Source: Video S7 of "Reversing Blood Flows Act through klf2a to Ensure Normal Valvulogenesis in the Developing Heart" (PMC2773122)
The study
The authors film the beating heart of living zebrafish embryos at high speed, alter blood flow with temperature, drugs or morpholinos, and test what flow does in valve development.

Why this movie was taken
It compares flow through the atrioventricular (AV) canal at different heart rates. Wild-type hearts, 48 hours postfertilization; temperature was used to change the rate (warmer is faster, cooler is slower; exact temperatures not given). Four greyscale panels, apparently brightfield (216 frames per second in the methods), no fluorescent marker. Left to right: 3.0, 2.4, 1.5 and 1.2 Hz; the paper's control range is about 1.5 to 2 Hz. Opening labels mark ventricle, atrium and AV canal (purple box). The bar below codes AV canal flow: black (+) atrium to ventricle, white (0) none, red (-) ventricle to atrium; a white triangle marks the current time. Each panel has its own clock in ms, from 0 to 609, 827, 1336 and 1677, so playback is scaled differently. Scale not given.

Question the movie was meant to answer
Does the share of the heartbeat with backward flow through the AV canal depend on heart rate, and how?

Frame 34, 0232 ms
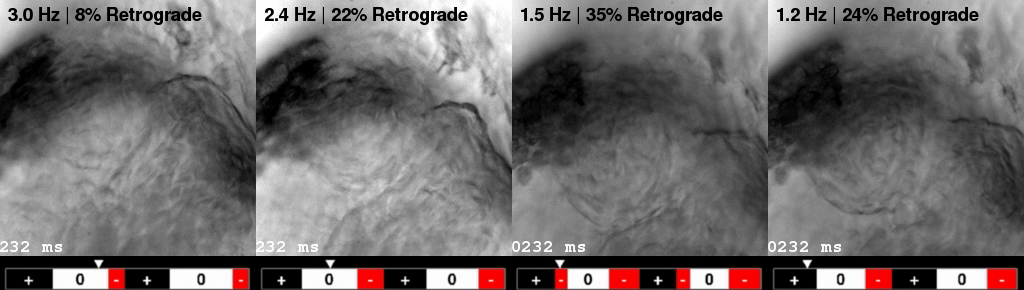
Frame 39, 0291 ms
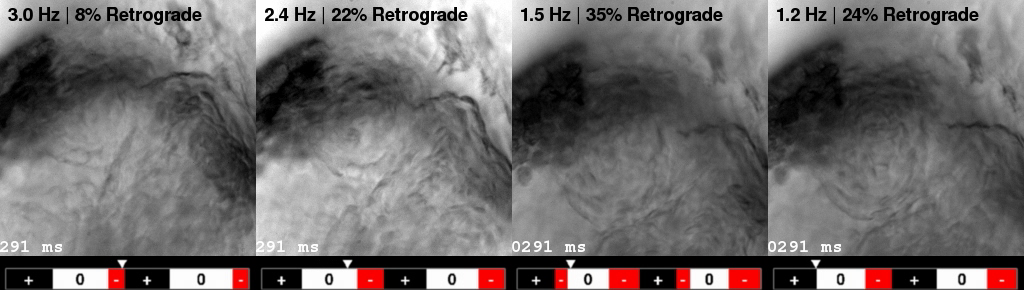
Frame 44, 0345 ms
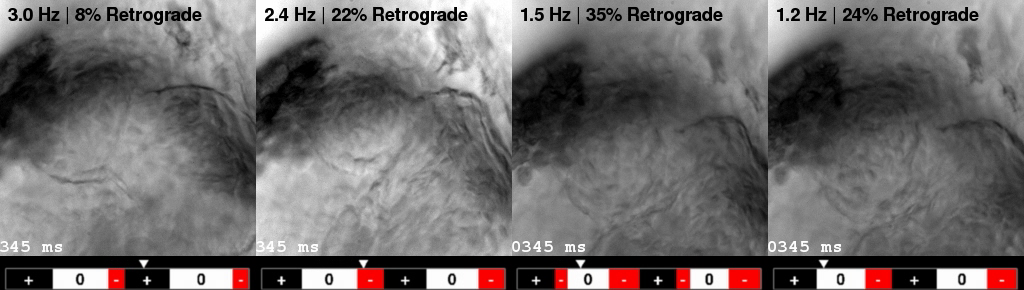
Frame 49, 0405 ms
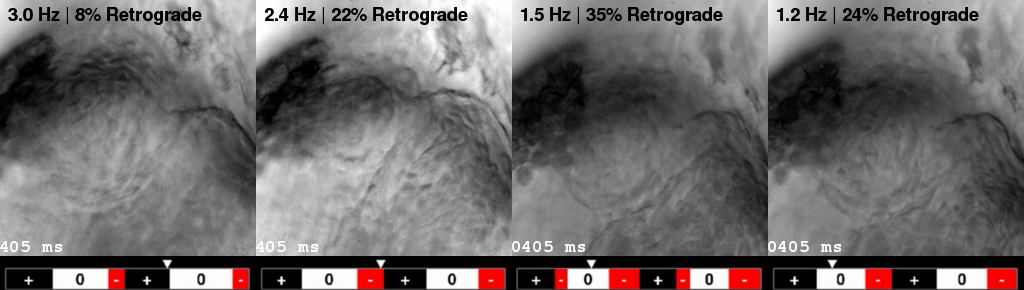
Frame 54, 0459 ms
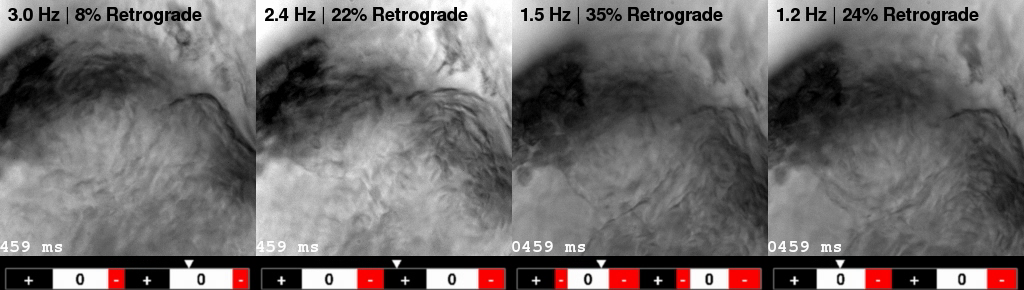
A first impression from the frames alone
A short dark seam appears inside the canal region as forward flow ends, in both beats. The notes treat the canal lumen as untraceable and discuss only the inner-curve fold. In the close-ups a separate, steep dark line lies inside the boxed canal area. It is absent or faint at 141-186 ms, emerges as an arc at about 223 ms during scored early reversal, is darkest at about 268-323 ms around scored closure, and fades later in the closed phase. The same line returns at about 950-1050 ms in beat two. Its phase-locking and position fit two thickened canal linings coming together, or an endocardial cushion edge. If so, the early reversal would be the time the linings take to meet. A ventricular wall crease or a row of blood cells moving into focus would look similar.

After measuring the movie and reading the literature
Dark canal line is probably a moving wall
A short dark line that appears each beat in the embryonic fish heart as blood stops flowing forward is real, but it behaves more like the edge of the heart wall swinging through view than like two canal linings meeting, and which wall layer it is could not be tested.

At 48 hours the zebrafish atrioventricular canal has no leaflets, and at the control heart rate blood runs backwards twice per beat. The first reader saw a short dark line in the canal as forward flow ends and asked whether it was two linings meeting or a cushion edge. Which tissue layer it is cannot be tested in this single-plane brightfield movie.

The line is real in 2 of 2 beats at 1.5 Hz. It emerges at frames 33-35, is darkest at 35-41 and leaves its fixed site by about 46, then repeats. It beats 300 random sites in each chamber. Its texture recurs 59 frames later with correlation about 0.95, against 0.4-0.5 in the lumen. It is tissue, not passing cells.

As a closure line it fails on duration. Across 2.4, 1.5 and 1.2 Hz it fades early in the scored no-flow phase in 6 of 6 beats, though the canal stays scored closed. In the 50-60 hpf control of Video S3, 2 of 2 beats show the line rising before reversal begins; in the beat followed to closure it is back at lumen level before no-flow starts. Defocus could also hide a line, so this weighs against contact without excluding it.

Peak timing is mixed: in 3 of 6 beats contrast peaks before forward flow ends, in 3 of 6 after. The 1.5 Hz beats, taken alone, fit either reading.

The line holds a steadier distance from the outer groove than five control sites (1.8-2.9 against 3.4-10.4 pixels), but its correlation with the groove is not unique: an atrial site nearly matches it in x, and the lower ventricular wall beats it in y. At 2.4 Hz it continues into the ventricle's rounded edge, and in S3 it borders the blood-filled ventricle.

The best account, about 75%, is a wall edge at the ventricular mouth of the canal, more likely the cushion-side face than a myocardial crease. The cushion-edge half of the reader's interpretation survives; the idea that early reversal is the time the linings need to meet is not supported. This covers at most three embryos; the 1.5 and 1.2 Hz panels share one, 3.0 Hz shows no clear line, and only 1 of 4 other movies does.

The source paper uses this movie for retrograde fraction and mentions no such line in the text and figures read. Canal closure by cushions and an endocardial ring here are established. What remains is a descriptive timing detail of known anatomy.

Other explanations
1) Two opposed linings meeting, about 12%. For: peak near closure in 3 of 6 beats (1.5 Hz both, 1.2 Hz beat 2). Against: it fades during no-flow in 6 of 6; S3 line is present in forward flow and reversal but at lumen level at no-flow; no two edges seen merging in the kymographs of 2 beats, though one edge could be out of focus. 2) Myocardial crease: included above, about 25%; not separable in brightfield. 3) Focus, shadow or refraction change with no distinct edge at that site, about 8%: not testable in one plane; it may also add to contrast under any reading. 4) Row of blood cells, about 3%: cross-beat r 0.95 against 0.4-0.5 in lumen. 5) Display or compression artefact, about 2%: seen in consecutive non-repeated frames, two beats and another movie.

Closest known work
Nearest opened: PMC6463132 (review): AV canal closes in a sphincter-like way with jelly/cushions filling the lumen, citing Patten 1948 on apposition of endocardial masses in chick. Same: the coaptation idea is old. Differs: no fish line timed against reversal. PMC3751826 (opened): moving endocardial boundary in fli1a:EGFP zebrafish, flow reversal at 40-50 hpf. Same: moving wall and reversal. Differs: no brightfield line. PMC406391 (opened): endocardial ring at the AV boundary at 48 hpf, multilayered cushions by 72 hpf. Same: anatomy at this site. Differs: static. PMC4894956, PMC8794269: abstracts only. Left as new: only the brightfield timing of this line in a few hearts, a descriptive detail.

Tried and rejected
Kymograph search for merging edges: none. Blood-cell test by cross-beat correlation. Random-site contrast control. Groove-following control at five other sites: offsets favour the line, correlations do not. 3.0 Hz: contrast at most about 9, no identifiable line. First 1.2 Hz seed misplaced, false absence; reseeding recovered it. S3 tracking after about f84 drifts and is discarded; replaced by a fixed-window measure with lumen control and parsed bar. An earlier draft said the S3 line vanishes at f98-102 and that 1.2 Hz peaks before forward flow ends; the first is corrected to f90-98, the second holds for one of two beats.

